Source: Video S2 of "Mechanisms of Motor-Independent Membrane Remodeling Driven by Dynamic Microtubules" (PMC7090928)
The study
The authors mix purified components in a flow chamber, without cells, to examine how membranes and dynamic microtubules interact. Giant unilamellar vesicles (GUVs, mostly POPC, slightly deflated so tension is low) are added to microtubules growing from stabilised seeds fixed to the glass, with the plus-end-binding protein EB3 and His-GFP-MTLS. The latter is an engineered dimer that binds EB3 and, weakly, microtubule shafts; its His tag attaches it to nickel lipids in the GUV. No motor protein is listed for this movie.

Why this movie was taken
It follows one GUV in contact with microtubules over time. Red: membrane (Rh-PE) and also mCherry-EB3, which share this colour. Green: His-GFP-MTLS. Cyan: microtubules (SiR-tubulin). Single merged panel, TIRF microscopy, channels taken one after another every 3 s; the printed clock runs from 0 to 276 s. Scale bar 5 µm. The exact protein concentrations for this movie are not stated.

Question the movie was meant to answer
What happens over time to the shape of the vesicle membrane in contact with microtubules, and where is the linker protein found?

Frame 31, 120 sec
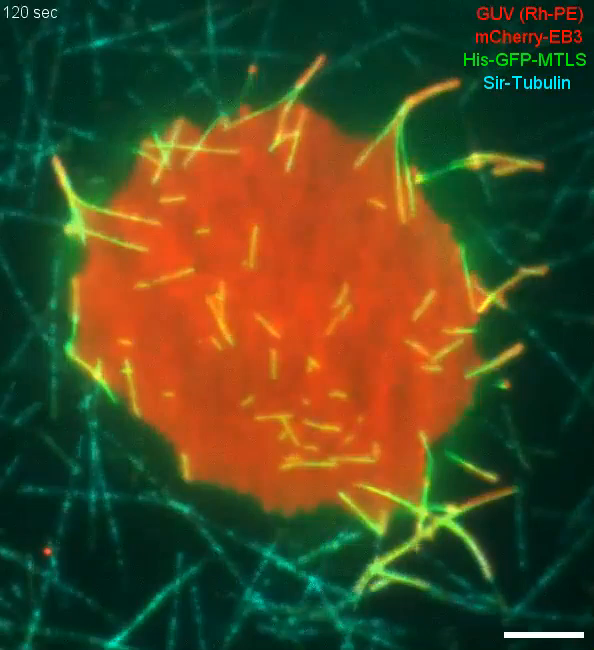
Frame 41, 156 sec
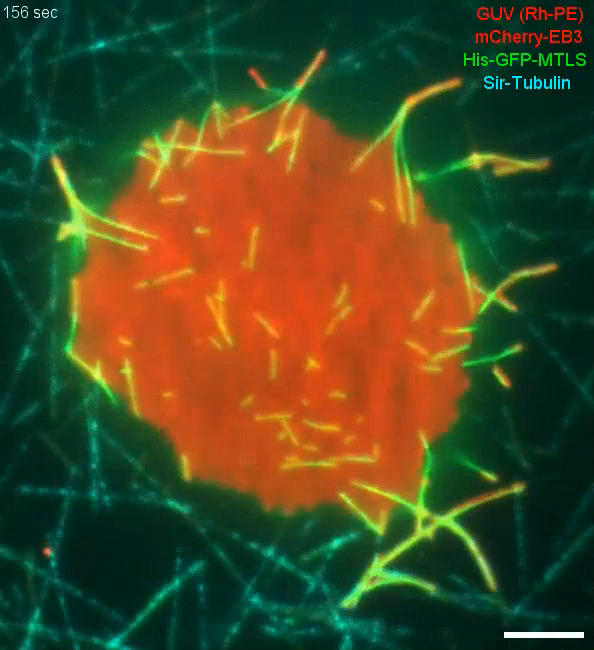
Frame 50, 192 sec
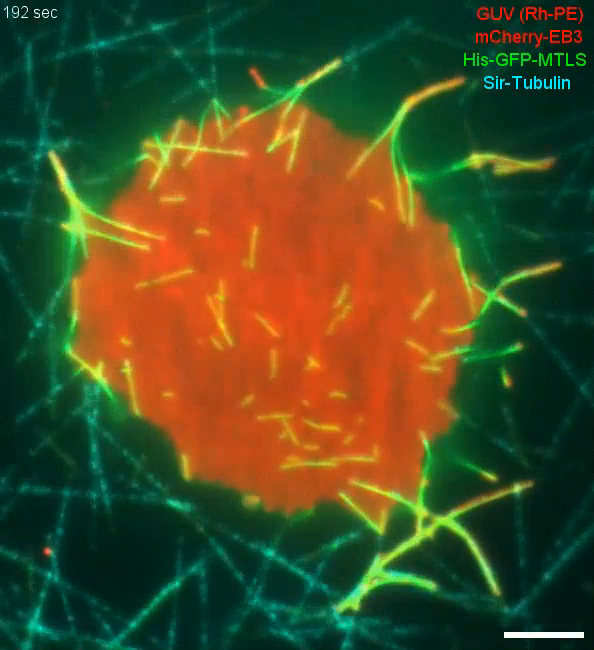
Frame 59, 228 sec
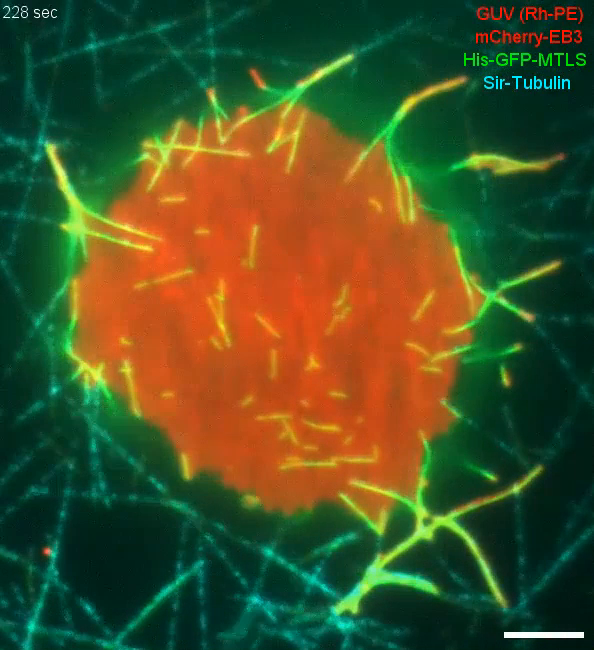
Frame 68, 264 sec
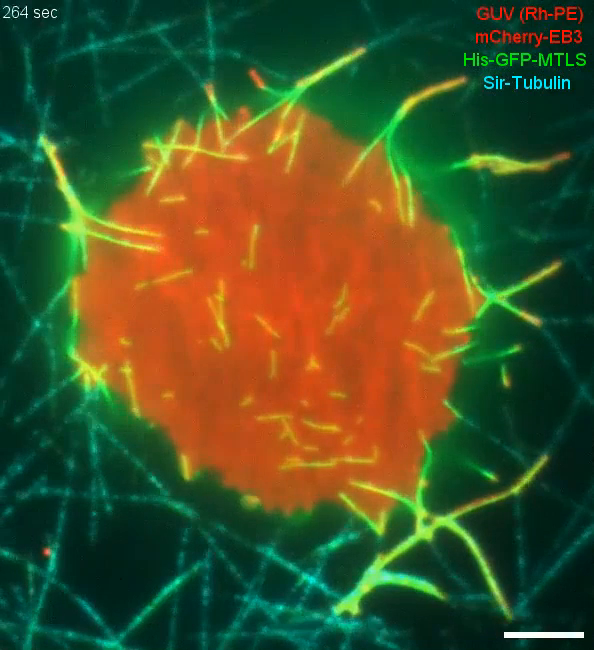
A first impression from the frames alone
A tube stalk is lost within one time step, its filament changes from curved to sharply kinked, and a new spike later emerges from the kink. Seen: through 108 s one smoothly curved linker-bearing filament runs from under the vesicle into a process with a membrane/EB3-rich tip. By 120 s most of the stalk is gone. The inner filament ends in a sharp apex that forms a V with a strand to the neighbouring process, and the old tip stays behind as a dot, later a short rod. From about 204 s a spike with a membrane/EB3-rich tip grows from the same apex. Known: strongly bent microtubules can break or depolymerise, and severed ends can regrow. Inference: the filament may have broken or lost its end under membrane load, isolating the tube tip, with the site reused later. This would make the adhesive membrane a breaker of microtubules as well as a follower. Alternatives are swinging and zippering onto the neighbour, as the notes favoured, or lifting out of the TIRF layer.

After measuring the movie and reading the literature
Membrane finger collapses, another climbs a nearby microtubule
In one membrane finger on one vesicle, most of the stalk vanished within 12 seconds and its tip stayed behind; a finger that later grew beside it followed a different filament already visible there, so this movie does not show membrane breaking a microtubule that then regrew.

First, what could not be tested: the cause of the loss. Tubulin is merged with the other colours, compression mixes blue with green, and only 24 time points 12 s apart exist. Everything below concerns one process on one vesicle.

Seen: a membrane finger extends until about 96 s, stopping near a crossing filament. Between 108 and 120 s its outer stalk disappears in red, and green falls from 68.5 to 21.7 and then to background by 132 s. No other sizeable patch lost red in that step, although other steps have such losses. The tip stays as a dot, then as a static rod turned by some 55 degrees and linked to the right-hand process.

Inferred: I lean to the supporting filament shortening, with the tube swinging about its stuck tip, at 40%. Linker per membrane in the rod falls by half, as expected if contact with a microtubule is lost. Against this, the rod still carries more linker than bare vesicle, the required speed of about 19 um/min exceeds that of membrane-contacting microtubules, and rod plus link is bent and still. Breakage stays at 30%. The bow did grow before the loss, from 0.27 to 0.48 um, but it is gentle compared with reported breaking curvatures.

The spike is a separate matter. Its path carried a diagonal filament above background at 96, 108 and 120 s, well before red reached that path at 204 s; empty control paths did not. The old stump ends about 0.8-0.9 um away from 204 s and does not lengthen. So 1 of 1 spike fits membrane climbing another filament, at 75%. Three measurements go against it: the filament signal weakens at 132-156 s and falls under the control limit at 144 s; the vertical filament behind the other arm is only marginal; and the advance of 0.9 um/min is slower than the paper's sliding speeds. The stump also touched the apex at 120-156 s, so a contribution then is not excluded. The sharp apex looks like filaments meeting, rather than one bent filament.

In sampled frames, 0 of 4 other movies shows a matching event, but conditions differ and one may be the same vesicle. In the main movie one other process loses red while its filament stays, and one dot becomes a rod, so neither sign requires breakage.

The paper shows this vesicle at 0, 1.6 and 4.8 min and apparently as a projection, neither of which shows the event's order. It already reports retraction and sliding. What is left is one example of a stuck tip linked to a neighbour. Raw tubulin frames would decide between shortening and breakage.

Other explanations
Breakage with the outer fragment swinging about its stuck tip (30%). For: stalk ends beside another filament's end; pivot; bent static rod plus link (about 53 px against about 61 px lost); bow increases to 108 s. Against: gentle bend (radius about 13 um against about 0.7 um at reported breaks); linker per membrane halves; no gap can be resolved. Whether membrane load would be the cause is untested.
Lift-out from the TIRF layer, or membrane leaving an intact filament (15%). For: hazy strand; 1 other process keeps its filament while losing red. Against: green is lost too and stays lost on the old path.
Two overlapping filaments coming apart (10%). For: cyan stub above the tip. Against: outer path is at background at 0-24 s, before the membrane.
Codec artefact (<3%): persists at all 13 later time points including 276 s. Photodamage as a trigger: possible, not testable.
Severed end regrows as the spike (about 5%). For: stump and apex touch at 120-156 s. Against: stump end is separate from 204 s and does not lengthen while the spike does.

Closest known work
PMC7090928 (source, opened in passages and figures): same assay, with retraction by depolymerisation or detachment and sliding on existing microtubules. Left as new: one example of a retained tip whose link ends up on a neighbouring process.
PMC9719553 (opened in passages): pinned and strongly bent microtubules break; quotes mean breaking curvatures in cells of 1.4-1.5 per um. Differs: kinesin gliding, taxol-stabilised, no membrane. Left as new: nothing shown, because breakage is not established here.
PMC13159159 (abstract only): kinesin-driven buckling damages lattices. PMC4557341 (abstract only): motors pull tubes from giant vesicles. Both motor-driven.
Eight keyword searches found no match for membrane-driven breakage; this does not prove absence.

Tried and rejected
Blue channel as tubulin: blue follows green through codec colour bleed, so no gap or continuity claim rests on it; the new path test reports green, in which faint free filaments are also visible. Its random segments include real filaments, so the limit is conservative, and the paths were chosen by eye after seeing the movie. Threshold stump length jumped between 0.7 and 3.5 um because of a crossing filament and was replaced by row-by-row ridges. Minimum-radius estimates fell mostly near chord ends and were dropped. Arrival time of the diagonal filament (between 84 and 96 s) may be affected by compression of faint detail. Identity of mmc4 with this vesicle not tested.

